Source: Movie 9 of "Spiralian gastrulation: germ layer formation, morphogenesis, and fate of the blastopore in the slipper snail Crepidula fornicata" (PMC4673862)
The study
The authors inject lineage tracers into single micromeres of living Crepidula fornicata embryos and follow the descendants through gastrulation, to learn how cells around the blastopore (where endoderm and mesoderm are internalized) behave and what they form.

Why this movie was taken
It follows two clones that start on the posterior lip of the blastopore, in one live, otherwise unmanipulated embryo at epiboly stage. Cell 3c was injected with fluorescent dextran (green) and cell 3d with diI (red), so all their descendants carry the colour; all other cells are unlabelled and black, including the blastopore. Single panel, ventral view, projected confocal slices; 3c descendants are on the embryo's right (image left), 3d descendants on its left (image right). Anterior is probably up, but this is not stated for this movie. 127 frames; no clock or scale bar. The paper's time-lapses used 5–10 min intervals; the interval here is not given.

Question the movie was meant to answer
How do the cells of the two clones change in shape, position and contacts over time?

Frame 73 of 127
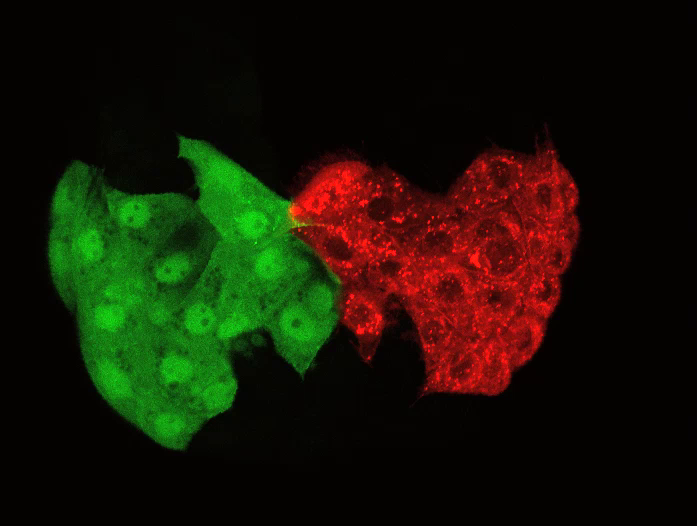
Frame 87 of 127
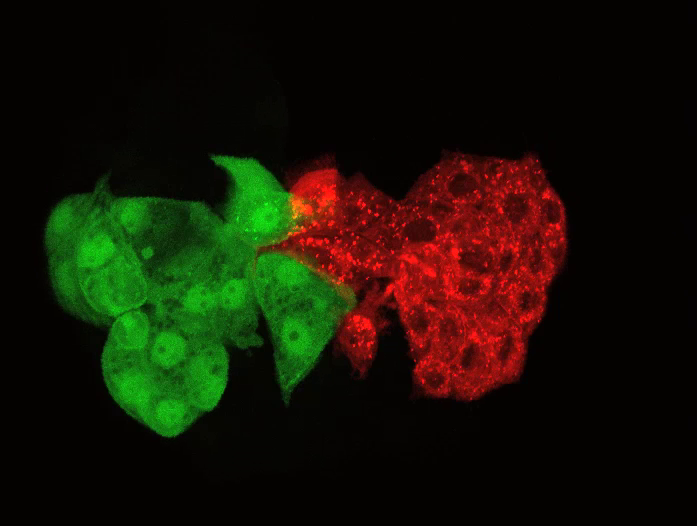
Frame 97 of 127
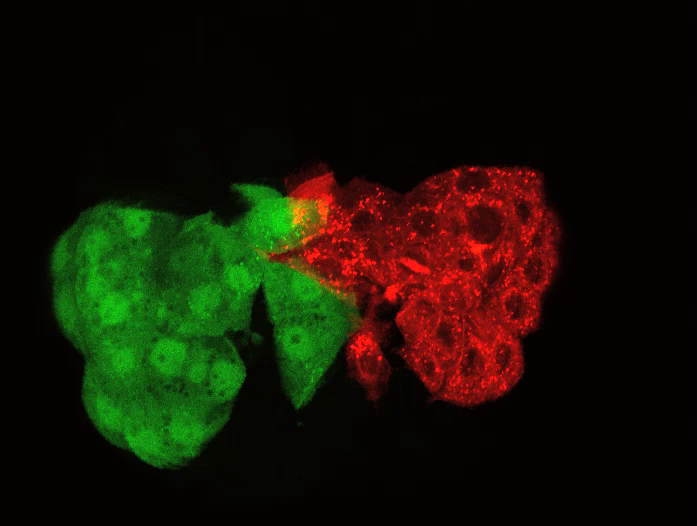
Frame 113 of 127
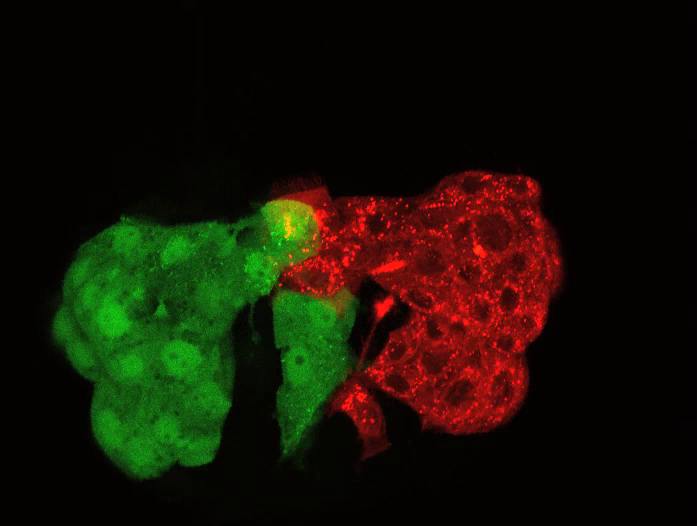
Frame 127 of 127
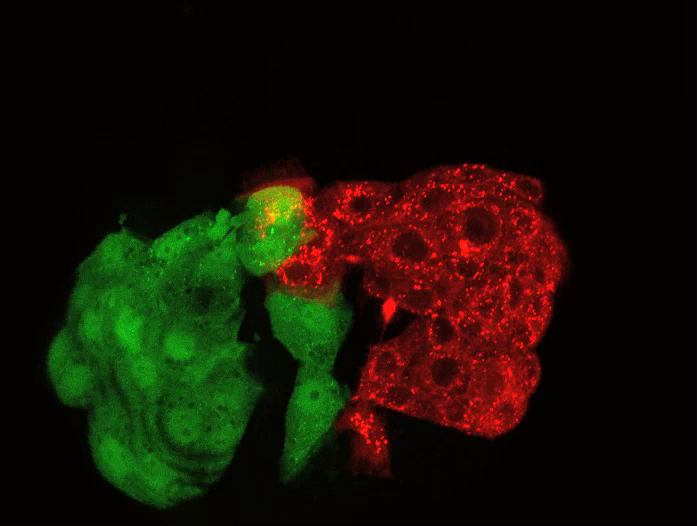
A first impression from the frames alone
Two openings on either side isolate a paired midline strip of 3c and 3d cells. Seen: a gap opens in 3d from about 80 and a slit lengthens in 3c from about 87-105. Between them lie the tapered medial 3c pair and the 3d tip cell, side by side and pointing posteriorly. The sides then diverge: the 3c slit reaches the 3d wedge and stays open posteriorly, while the posterior 3d lobe closes its gap below at 108-113. Inference: unlabelled cells may enter on both sides, so that a midline strip is sorted out of both clones as one unit.

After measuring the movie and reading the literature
Neighbouring cell clone flanks the ventral midline strip
In one snail embryo, a strip of cells from two labelled clones slides back along the belly midline between two dark gaps, and the source paper's other embryos show that unlabelled cells of a neighbouring clone lie in those places.

The test that would settle this, 2d labelled together with 3c and 3d in one embryo, cannot be run on these movies. The filling of the gaps is therefore inferred from other embryos.

What is seen: while the posterior lip of the blastopore closes, medial cells of both clones are drawn backward along the ventral midline, and a dark gap lies on each side (2 of 2 sides, one embryo). On the 3c side a notch deepens steadily: its apex moves from y=370 at frame 44 to 284 at frame 100, and its distance to the 3d wedge falls from 126 px at 76 to 25 px at 104. The notch is older than the reader's frame 87. On the 3d side a notch also precedes frame 80. Between 104 and 108 the posterior 3d lobe touches the tip cell 3d221 and encloses the gap, whose area grows from 607 px at 104 to 3,857 px at 124. At a stricter threshold the gap is not enclosed in the last frame.

What goes against the reader: the strip is not sorted out of both clones as one unit. Of four named cells, 3d222 stays joined to the 3d mass and 3d221 regains contact with 3d; only the two 3c cells come away along most of their length.

The inference that unlabelled cells lie on both sides is supported, but darkness here does not show it: unlabelled cells and empty space would look alike. The support is that labelled 2d forms two arms flanking the midline in 3 of 3 panel sets viewed, and similar gaps appear in 3 of 3 stills of other embryos. No opened movie tests both openings: Movie 10 shows only the strip cells, and Movie 4 is blurred.

The source paper reports this. It names the strip cells in frames of this movie, says they zipper, intercalate and cleave the 2d clone into two arms, draws 2d beside the strip and follows the strip to neurotroch-like and terminal cells. Fig. 12v,x,z labels the gaps '2c clone', against the text and other figures; I infer a labelling slip.

What is left is small: the enclosure and growth of the 3d-side gap, and the different timing on the two sides, in one embryo. That it cuts off a future sensory cell, and which tissue moves actively, are untested.

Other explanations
1. Extracellular space or a tear. For: near-background interior, and threads across the 3d gap. Against: gaps recur in 3 of 3 stills (Fig. 12v, x, z), and labelled 2d arms have the matching place and shape. About 0.05, and it could hold for part of a gap.
2. Labelled tissue curving out of the slices. For: projected stack, and clones bulge late. Against: sharp edges, steady openings, an enclosed hole that grows, and 2d arms seen there. About 0.03; not tested with depth data.
3. Cells of the 2c clone, as Fig. 12 prints. For: the printed label. Against: 2c is drawn laterally on one side only in Figs. 14 and 16, and the Fig. 12 legend says 2d. About 0.02.
4. Active entry of the 2d arms rather than passive splitting. The paper describes displacement; nothing in the movies opened separates these.

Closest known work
PMC4673862 (source, opened) is the nearest: same movie, same cells, larval fates, and labelled 2d arms flanking the strip. Left as new: only measurements of the openings and the left-right difference in one embryo.
PMC5603038 (Crepidula first quartet, 2017, opened at passages): restates 3c2/3d2 zippering and the ciliated ventral midline; nothing on the gaps in those passages.
PMC3724503 (Crepidula 4d fate map, 2012, opened at passages): concerns 4d mesoderm; nothing on this strip in those passages.
PMC2949861 and PMC10730015: search hits only, not opened.

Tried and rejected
Duplicate frames and bleaching: checked, not the cause. Threshold: apices agree at 25 and 35, but at 45 the late right-hand enclosure opens.
Intensity inside the gaps as a test for cells: uninformative, because unlabelled cells are also dark.
Slit-to-wedge distance after frame 104: unusable, the tracker jumps.
Movie 10 as a repeat of the openings: withdrawn, because the lateral 3c cells are not shown in it. Movie 3: saturated posteriorly. Movie 4: tissue but no clone identity; its red patch lies on the brightest area and was not used.

